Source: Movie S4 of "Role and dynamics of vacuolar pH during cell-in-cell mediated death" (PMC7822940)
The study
The authors film cultured epithelial cells in which one cell is enclosed in a vacuole of another (entosis). They use keima, a genetically encoded pH sensor, to follow vacuolar pH and the fate of the inner cell.

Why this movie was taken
It is one of several recordings of LC3 recruitment to these vacuoles. The cells are MCF10A (non-transformed human epithelial line) stably co-expressing keima and EGFP-LC3; the paper names no drug treatment for this movie. Keima excited at 440 nm is shown green and at 550 nm red: green means near neutral, yellow or orange intermediate, red acidic. EGFP-LC3 is shown purple. The four panels have no labels; from the colours they appear to be, left to right, merged keima, EGFP-LC3, keima plus LC3, and DIC. Epifluorescence, ×20 objective, 37 °C. The printed clock runs from 0 to 1219 min over 62 frames, about 20 min apart (the methods state 10 min imaging intervals). No scale bar is visible.

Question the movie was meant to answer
What becomes of an internalized cell, do its keima colour and the LC3 signal around it change, and how are any changes related in time?

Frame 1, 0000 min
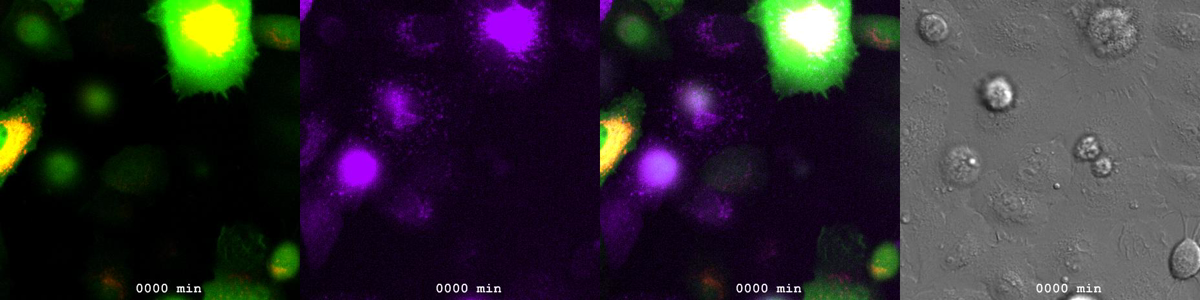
In entosis, one living epithelial cell is taken into another and sits in the host's vacuole, its own plasma membrane facing the vacuole membrane. Known work shows that the inner cell can escape, divide or die. Often the host attaches LC3 directly to the single vacuole membrane, without building an autophagosome; lysosomes then fuse, acidify the vacuole and digest the inner cell, although acidification may also come first. Keima reports the pH where the sensor itself sits, and EGFP-LC3 shows where LC3 gathers, so together they can order these events.

At the start, two rounded MCF10A cells left of centre carry largely near-neutral keima, so neither shows bulk acidification. The lower is filled with diffuse EGFP-LC3, with no distinct rim around it; this is probably its own cytosolic pool, and a thin coat could be lost in the out-of-focus glow. The upper overlies a patch and scattered LC3 puncta, probably autophagosomes or other LC3-bearing vesicles in a flat cell beneath or around it. Either could be internalized, but this frame alone cannot separate enclosure from a cell resting on top. A spread neighbour at the left edge has intermediate-to-acidic keima around a near-neutral nucleus, consistent with sensor accumulated in lysosomes. Expression varies greatly between cells, so colour is safer than brightness for judging pH.

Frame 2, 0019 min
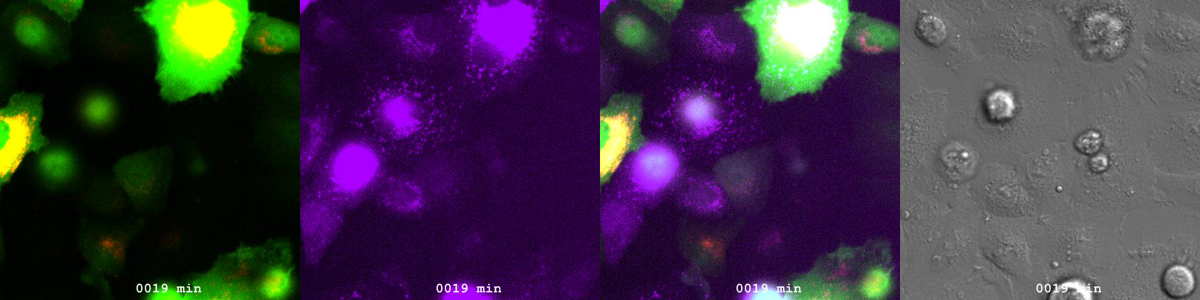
Neither candidate inner cell has started to acidify: keima in both rounded cells left of centre remains largely near neutral, and LC3 forms no continuous rim around either. Around the upper one, LC3 puncta now resolve on nearly all sides, far beyond its rounded body. This strengthens the idea of a spread cell beneath or around it, but still does not prove enclosure. The puncta are scattered rather than lined up on one boundary, which fits separate autophagosomes or endolysosomal vesicles better than a coat on an entotic vacuole.

The large, strongly expressing cell at the top reshapes its lower margin, extending a broad lobe where it had a spiky edge, probably by actin-driven protrusion. LC3 puncta also show in its peripheral cytoplasm. DIC outlines a rounded, granular body over its saturated centre, making it another possible cell-in-cell pair, though a thick cell centre could look similar; saturation prevents a pH reading there. The LC3 background and apparent focus also changed, so sharper puncta need not mean new ones.

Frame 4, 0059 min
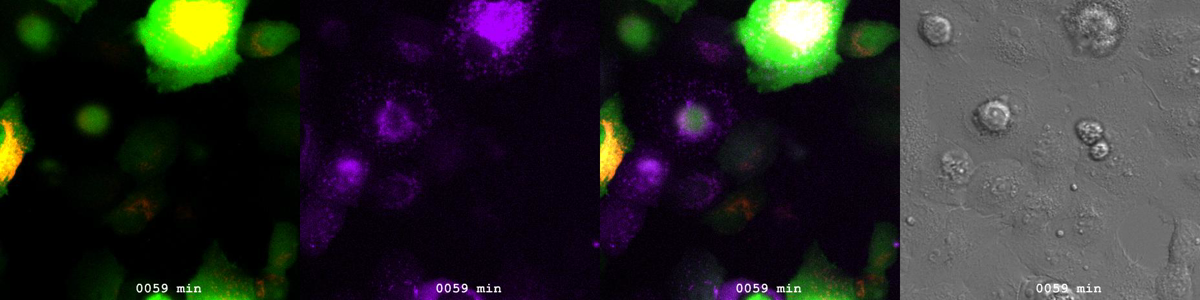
The two candidate inner cells now diverge. In the upper one, LC3 changes from a filled patch into an uneven ring, while DIC resolves a granular collar around the rounded body. Most of the ring lies inside the outline of the near-neutral keima body, so it is probably largely the inner cell's own LC3-bearing cytoplasm and vesicles around an LC3-poor nucleus, brought out by sharper focus and lower LC3 background. A lopsided patch just beyond the outline, and the scattered puncta farther out, fit a spread host. Host LC3 on all sides and the collar give the best support yet for enclosure, but this ring is not evidence of LC3 recruitment to a vacuole membrane. Bulk acidification has not begun.

The lower cell loses most keima and diffuse LC3 between 19 and 39 min, without a visible acidic stage, yet a granular body remains in DIC. Losing both soluble proteins abruptly suggests plasma-membrane rupture rather than vacuolar digestion, although detachment of an overlying cell is possible. The residual LC3 patch may belong to a cell beneath.

At lower right, a smooth rounded cell gives way to two elongating cells, probably daughters respreading after mitosis.

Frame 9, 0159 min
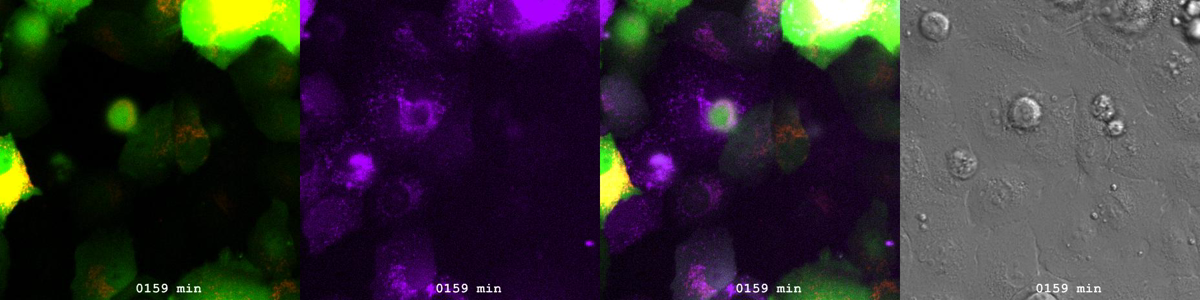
The upper pair is still at the stage before bulk acidification, and its enclosure looks firmer. The keima body and the surrounding LC3 puncta shift together toward the right, as expected if a migrating host carries the inner cell in a vacuole. The keima body now shows a more acidic rim around a near-neutral centre, and the LC3 ring falls largely on that rim, inside the body's outline. The pattern fits an inner cell with its own lysosomes and LC3-bearing vesicles packed around an LC3-poor nucleus. A second, one-sided LC3 patch beyond the outline belongs to the host. The ring therefore does not show LC3 lipidation of the entotic vacuole, although host cytoplasm above or below the body could add to it. The slight yellowing at 139–159 min is mainly this rim, so it need not mean the whole cell is acidifying.

The lower granular body rounds up with little keima, while its bright LC3 patch moves with it and becomes clumpy. My earlier suggestion that this patch lay only in a cell beneath is now weaker; it may be LC3 retained in the remnant or host LC3 around it.

Nearby, a spread cell with acidic perinuclear keima, probably lysosomal, migrates alongside another.

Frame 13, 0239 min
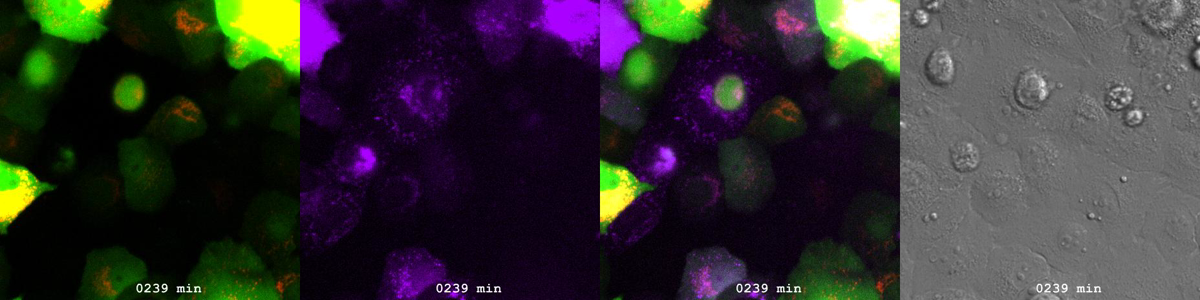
The upper inner cell still has not undergone bulk acidification, while its LC3 ring rearranges. The ring persists through 200 min, then loses contrast at 220–239 min. By 239 min the LC3 inside the body's outline is concentrated on the same side as a small acidic patch, so it is most likely on the inner cell's own lysosomes or autolysosomes, which have gathered to one side. Separately, a one-sided LC3 patch and scattered puncta remain in the probable host, with no bright, continuous rim of the kind expected of vacuole lipidation. A focus change may contribute to the loss of the ring. The inner body swells slightly in outline and stays yellow-green; its yellowing persists without clearly progressing.

The lower remnant stays granular and keima-poor, as a dead cell would. Its LC3 condenses from clumps into a compact patch still overlying it, favouring a link to the remnant or its immediate surroundings, though not showing which cell owns it.

The neighbour with acidic perinuclear keima separates from its former partner, showing that the surrounding cells remain motile.

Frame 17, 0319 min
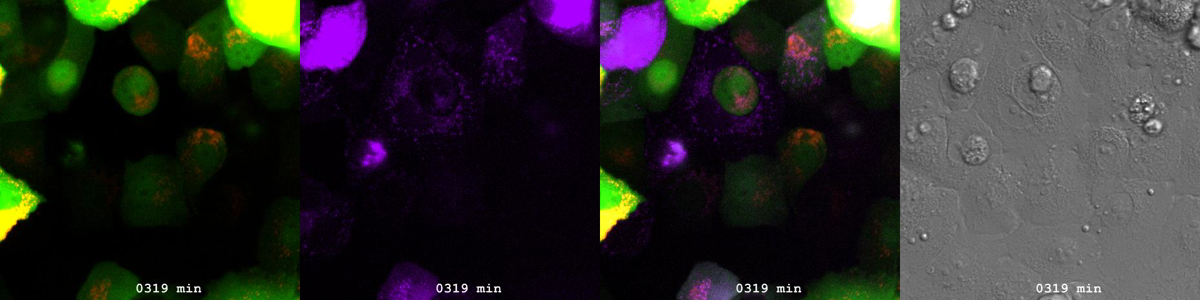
The probable inner cell of the upper pair flattens or swells without bulk acidification. Its keima body almost doubles in area from 239 to 319 min while dimming in proportion, so its total near-neutral keima hardly changes. DIC resolves a smooth outline matching it, with a smaller dense body off-centre inside. An intact cell spreading out or swelling would explain this, the dense body being perhaps its thickest part, condensed contents or another enclosed body.

The acidic signal gathers into a granular patch curving around a smooth, acid-poor area, as lysosomes gather beside a nucleus. A faint LC3 patch inside the same outline coincides with it, whereas the host's LC3 puncta carry little acidic keima, so these are most likely the inner cell's own lysosomes and autolysosomes. Keeping them apart from near-neutral cytoplasm argues for a living cell rather than keima loose in a vacuole. The yellowing has not progressed into bulk acidification.

Host LC3 puncta surround the body, separated from it by an LC3-poor gap and without forming a continuous rim, so recruitment to the vacuole is still not evident. The lower remnant remains granular and keima-poor, with its compact LC3 patch persisting.

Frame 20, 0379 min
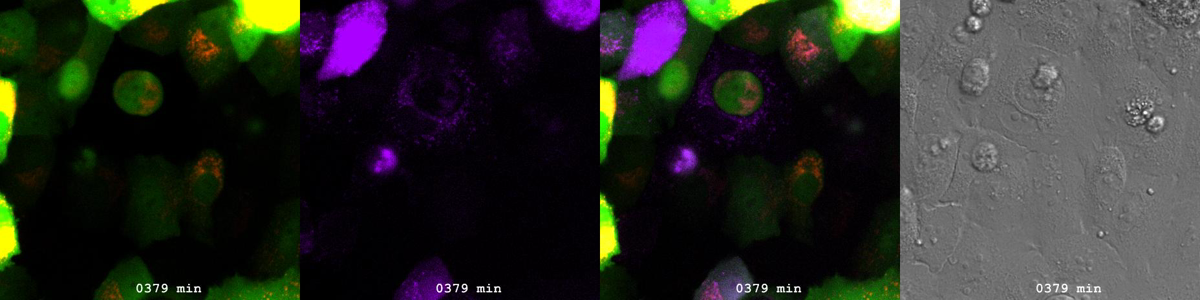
The upper inner cell appears to reach a plateau. After widening slightly more by 339 min, its keima body keeps its size and stays mostly near neutral. The acidic signal remains on one side, spreading along the edge at 339–360 min and gathering again by 379 min, around a smooth acid-poor area that is probably the nucleus. Faint LC3 follows the acidic patch inside the outline, while host puncta outside it lack acidic keima, so the patch most likely marks the inner cell's own lysosomes. Persistent separation of acidic and neutral keima favours a living cell. The dense body inside becomes lumpier in DIC, perhaps from slow breakdown or only rotation.

Host LC3 puncta crowd more closely around the body, especially on its lower side, but still form no continuous coat. The drop at 360 min affects every cell, so it is not LC3 release.

Further left, another rounded, near-neutral body within a spread cell's outline lengthens into an oval, making it a further candidate pair without acidification. The lower remnant is essentially unchanged, and its LC3 patch still travels with it.

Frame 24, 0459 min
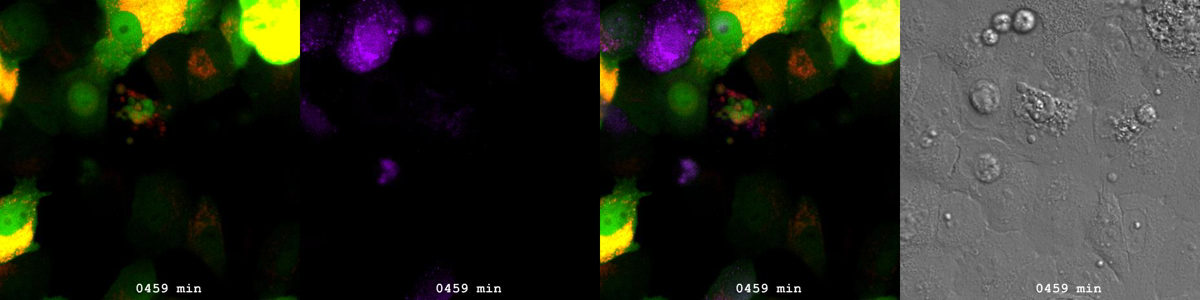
The upper inner cell appears to die between 379 and 400 min. Its broad keima body abruptly contracts to under half its area and becomes a small, brighter, still mostly near-neutral mass, while DIC turns coarsely granular around it. Its total keima does not fall, so the cell keeps its soluble contents as it collapses instead of rupturing. It becomes lobed by 420 min, then breaks into round, near-neutral fragments, as in apoptosis-like shrinkage and blebbing.

More acidic small bodies spread around the fragments at 440–459 min, probably pieces meeting host lysosomes or the inner cell's own lysosomes set free. Collapse thus precedes widespread acidification. The granular DIC area also widens, so the host could be dying too.

LC3 over the shrunken body at 400–420 min coincides with its acidic core and is probably the inner cell's own, concentrated by the collapse. Host LC3 puncta close in around the body but stay outside its edge and form no clear continuous rim; their later fading accompanies dimming in other cells. The left candidate stays largely near neutral, and the lower remnant persists.

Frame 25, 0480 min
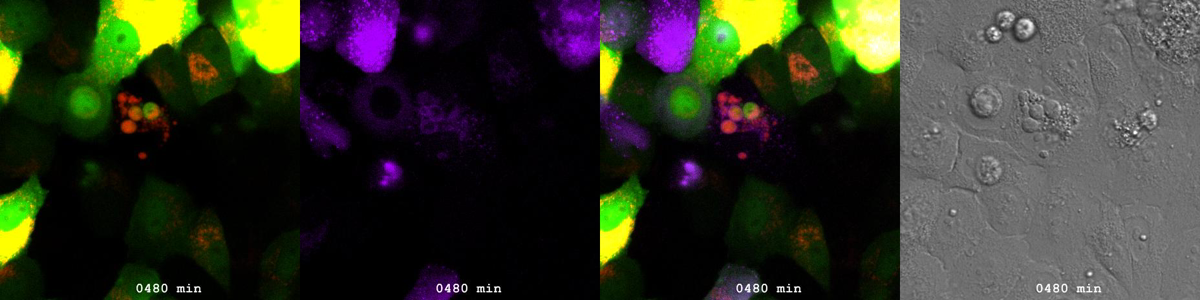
The remains of the upper inner cell now acidify fragment by fragment. Within about 20 min most round pieces shift from near-neutral or intermediate keima to acidic, while one keeps a near-neutral core. A colour shift survives the brightening seen in every cell, so it is probably a real pH fall. Different pH in neighbouring pieces implies separate membrane-bounded compartments, each probably fusing with lysosomes at its own time, and DIC resolves smooth round bodies there. Keeping them acidic needs working proton pumps, which weakens my suggestion that the host was dying.

Faint LC3 outlines now appear around the larger pieces that are already acidic or partway there, but not around the piece with the near-neutral core. That piece has begun to acidify without an outline, so here LC3 seems to arrive during the pH fall and not before it. The outlines could be LC3 on the fragment vacuoles or host cytoplasm squeezed between them.

The left candidate stays near neutral inside a broad, diffuse LC3 halo with an LC3-poor centre, and its keima shows a thin, slightly acidic rim around a near-neutral centre, as lysosomes around a nucleus would. This supports enclosure of a living cell; the halo resembles host cytosol excluded from a vacuole rather than a membrane coat.

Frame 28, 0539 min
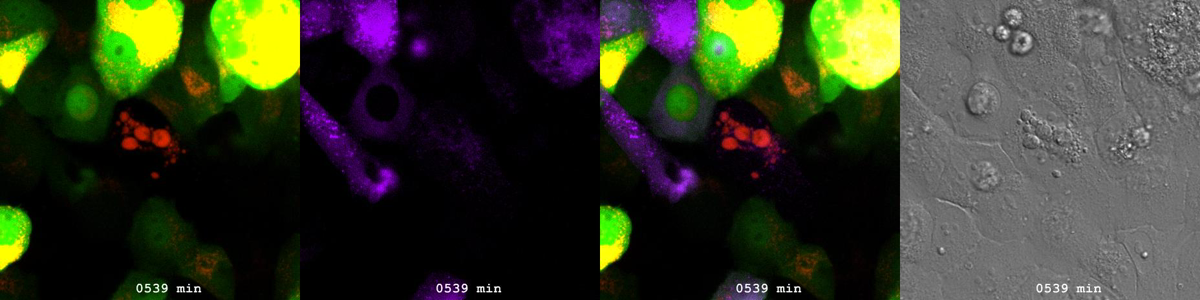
The remains of the upper inner cell finish acidifying, and faint LC3 outlines pass from piece to piece in the same order. The last near-neutral fragment becomes intermediate at 500 min and acidic by 519 min. It gains an LC3 outline at 500 min, after its keima had begun to shift, and loses most of it by 539 min. The piece that acidified first is already losing its outline at 500 min. Each outline thus lasts roughly 20–40 min around the pH fall. This fits brief LC3 attachment to the fragment vacuoles; transient host LC3 on entotic vacuoles is known, although there it was seen before lysosomal LAMP1 arrived (PMC10907354). The left host's LC3 does not dim meanwhile, so bleaching is not the cause, though local focus or rearranged cytoplasm could contribute. The fragments barely shrink, and keima is known to resist lysosomal proteases.

The left candidate stays near neutral within a sharply LC3-free space as its host becomes angular, still without a bright membrane rim.

An LC3-expressing neighbour advances an elongated process to the lower remnant by 519 min, and its tip curves against it by 539 min. This could be contact, overlap or the start of engulfment.

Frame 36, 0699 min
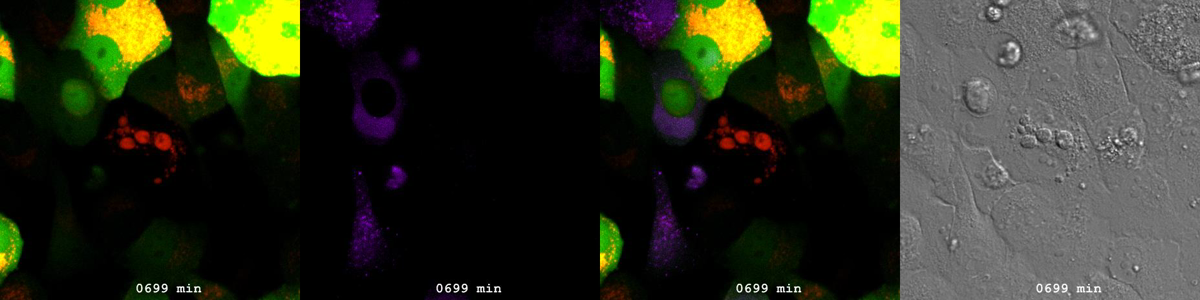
The left pair settles into a stable cell-in-cell arrangement, while the acidified remains elsewhere persist. As the left host lengthens, diffuse LC3 resolves into a smooth, brighter, concave patch pressed under the inner cell, clearest from 639 min. This is probably the host nucleus, bent into the crescent typical of entosis and bright because EGFP-LC3 commonly enters nuclei; a small keima-poor spot within it resembles a nucleolus. It strengthens the case for enclosure. The inner cell stays round and largely near neutral, with a thin acidic, probably lysosomal rim around an acid-poor centre that is probably its nucleus, so it looks alive. With no bright LC3 rim, neither bulk acidification nor sustained vacuole lipidation has begun.

The fragments of the upper inner cell stay acidic without regaining clear LC3 outlines. Their acidic keima does not fade, so the vacuoles hold their pH while the sensor resists digestion.

The elongated LC3-expressing neighbour slides past the lower remnant, then spreads farther down. The curled LC3 patch stays with the remnant, so my suggested start of engulfment was probably passing contact or overlap, with that patch contributing to the apparent hooked tip.

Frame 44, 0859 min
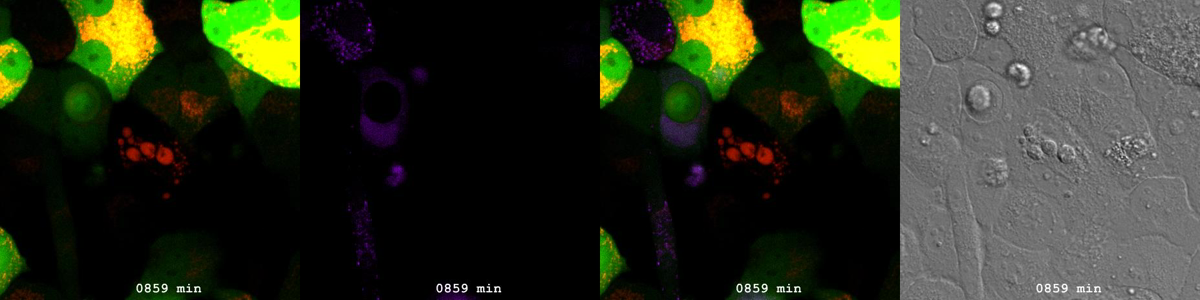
The left inner cell remains enclosed without bulk acidification and behaves like a living cell. Its keima separates into a brighter, near-neutral part and a dimmer remainder filling the LC3-free space, while DIC separates a compact body from a smooth surrounding circle that matches that space. The bright part overlies the compact body, so it is probably the thickest part of the cell. The acidic signal is granular and mobile: it lies mostly in the periphery, shifts over the bright part at 799–839 min, and is peripheral again by 859 min. A rounded, acid-poor area with a small dark spot shows beside it at 799 min, like a nucleus with a nucleolus. Lysosomes moving around a nucleus explain this better than leaked keima in a vacuole, and the overall balance of acidic to neutral signal does not change. Even when LC3 brightens throughout the field at 759 and 839 min, the host shows diffuse cytosol and a bent, probably nuclear patch, but no distinct vacuole coat.

The acidic fragments elsewhere regain no LC3 outlines even in those bright frames, supporting transient rather than maintained LC3. The lower remnant persists. The elongated LC3-expressing neighbour narrows into a spindle, while LC3 puncta in the upper-left cell surround an emerging LC3-poor centre, probably its nucleus or a vacuole.

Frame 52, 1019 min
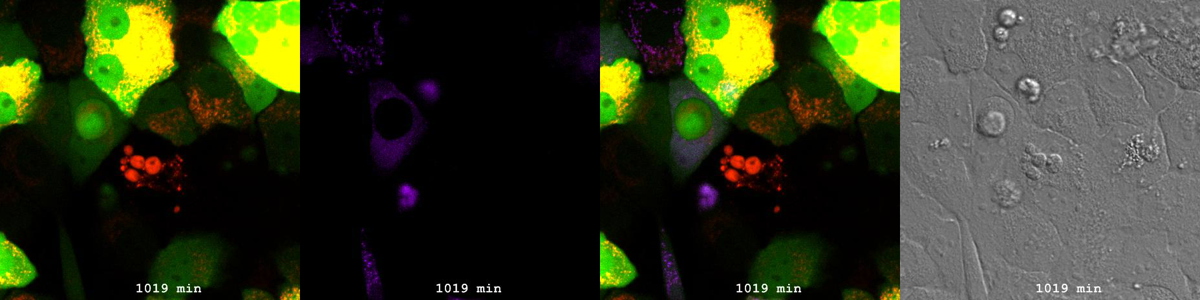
The left inner cell stays enclosed and near neutral, with no LC3 coat. Its acidic signal forms a granular rim, strongest on one side, around an acid-poor, near-neutral centre, and the balance between them stays in the range seen earlier in each of them; the stronger tint at 999 min is partly a field-wide colour shift. This is the layout of lysosomes around a nucleus in a living cell and not a pH fall spreading inward. DIC agrees: a compact, bright body, probably the thick part of the cell, sits off-centre in a smooth circle that the cell fills. The vacuole does not collapse as its host becomes angular, and even at 879 min, when LC3 is brightest, the host signal looks cytosolic. A cell can therefore sit in a host for hours without the vacuole acidifying it.

The acidic fragments draw from a row into a tighter cluster, probably carried by host cytoplasm, remaining acidic without clear LC3 outlines. Digestion thus appears slow, at least for protease-resistant keima. The lower remnant persists with its LC3 patch.

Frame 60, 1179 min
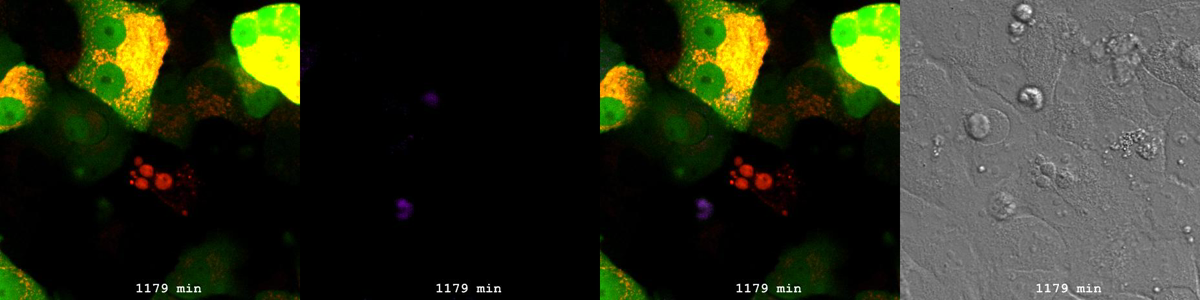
The left inner cell begins to push out of its vacuole, still without bulk acidification. Its compact body and acid-poor nuclear area slide from inside the smooth vacuole outline to the edge facing away from the host nucleus, and by 1139 min near-neutral keima bulges past that edge. Its bright core then dims by about a third relative to host cytoplasm between 1139 and 1159 min, as keima spreads into a broader area outside the outline; acidic signal does not replace it, so flattening explains the fading better than digestion. The vacuole outline meanwhile shrinks by roughly a fifth in radius. Acidic granules still ring the nuclear area, most densely on one side, as lysosomes of a living cell would. Escape of a live inner cell is the simplest reading, although this view cannot show the membranes opening.

The host spreads from an angular to a broad shape. Its diffuse LC3 falls even at 1159 min, when the lower remnant's patch is bright. Faint LC3 puncta, some near acidic host spots, line the vacuole's host side as an open crescent, with none on the side where the inner cell emerges. Bleaching, thinning cytoplasm or LC3 turnover could explain the fall; no closed rim forms.

The older fragments remain acidic.

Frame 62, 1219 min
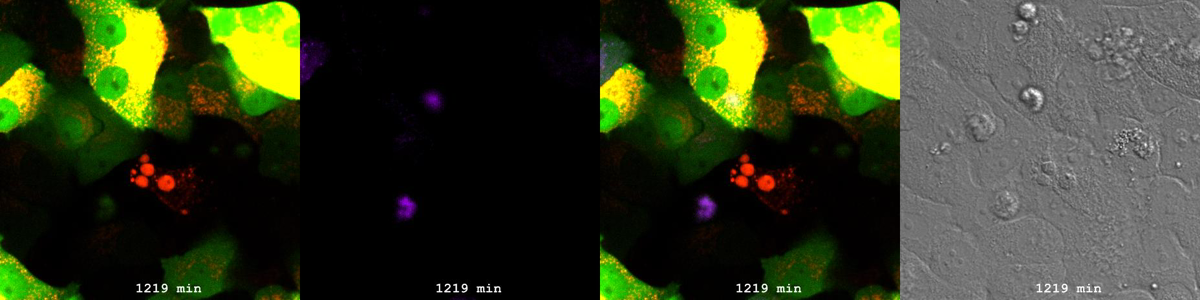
The left inner cell has largely left its vacuole, still near neutral. At 1199 min its acid-poor nuclear area lies outside the shrinking vacuole outline, ringed by acidic granules, with only a lobe of the cell left in the circle. By 1219 min that outline has collapsed to a small notch edged by a thin keima-poor gap, and the cell looks spread and irregular beside its host, its lysosome-like granules around the nucleus. The compact DIC body becomes angular, then coarsely granular, as it flattens. Known work found that about 18% of internalized MCF10A cells are eventually released and look normal (PMC10907354). Contraction of the vacuole around a dying cell fits less well, because the nucleus moves out and no acidification follows; overlap with the next cell cannot be excluded. Faint host LC3 puncta flank only the remaining notch and never close into a rim.

The older fragments remain intact and acidic. They have become somewhat smaller since 539 min, while their acidic keima is at least as bright, consistent with slow compaction. The recording thus ends with two outcomes: one inner cell collapsed, then acidified piecemeal with brief LC3 outlines; the other stayed enclosed for hours without acidifying and was probably escaping. The LC3-bearing lower remnant persists.

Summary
In entosis, a host holds a living cell in a vacuole. If that cell dies, lysosomal fusion and proton pumping can acidify and digest it; LC3 on the vacuole membrane can accompany this. Some inner cells escape instead.

In the central pair, scattered host LC3 surrounded a mostly near-neutral inner body. An LC3 ring (59–200 min), then a patch, lay mainly within that body beside its acidic granules, so it was probably the inner cell's own. The body widened until about 339 min with little change in total keima, then collapsed between 379 and 400 min and fragmented from 420 min. Acidic small bodies appeared by 440–459 min. Most large fragments were acidic at 480 min and the last by 519 min, with brief, faint LC3 outlines at 480–519 min. The fragments stayed acidic to 1219 min.

The left host held a near-neutral inner cell, with lysosome-like acidic granules around an acid-poor nucleus, in an LC3-free space for hours. From about 1139 min the cell bulged out of the shrinking vacuole; by 1199 min its nucleus lay outside, and by 1219 min only a notch remained. This is probably release of a living cell. A third cell lost keima between 19 and 39 min, leaving an LC3-bearing remnant, probably after membrane rupture.

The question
The movie answers this in good part. One probable inner cell clearly changed from near neutral (239 min) through mixed fragments (459 min) to acidic remains (859 and 1219 min), and its collapse came before bulk acidification. The other never acidified and probably escaped.

LC3 formed no continuous host rim around either intact inner cell. After the collapse, faint outlines followed the pH fall from fragment to fragment: the last fragment was already partly acidic without one at 480 min, gained one at 500 min and lost most of it by 539 min. Here LC3 seems to arrive during acidification and leave soon after it. Weak signal, 20 min sampling, overlapping fragments and dim LC3 at 459 min limit this, and nothing here shows that LC3 causes acidification.

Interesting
First, fragments of one inner cell acidified separately, each with its own brief LC3 outline, and kept acidic keima for about 12 h. They probably occupied separate vacuoles that fused with lysosomes at different times. I am fairly confident of the asynchrony, moderately of the LC3 order. Confocal imaging of LC3, LAMP1 and a vacuole-membrane marker every minute, with and without bafilomycin, would test it.

Second, the left inner cell apparently left its host after many hours. Its nucleus crossed the vacuole outline, its keima stayed near neutral and the vacuole collapsed behind it. My confidence is moderate to high; a longer recording with separately labelled inner and host membranes would show whether it detaches, spreads and divides.

Third, the keima-poor remnant kept a compact LC3-channel patch for about 20 h, and another rounded, keima-poor body near the left host also carried signal at 859 and 1219 min. Dead cells may retain insoluble LC3, or simply autofluoresce. The persistence is clear; its source is not. Cells lacking EGFP, lipidation-defective LC3 and LC3 antibody staining would help.

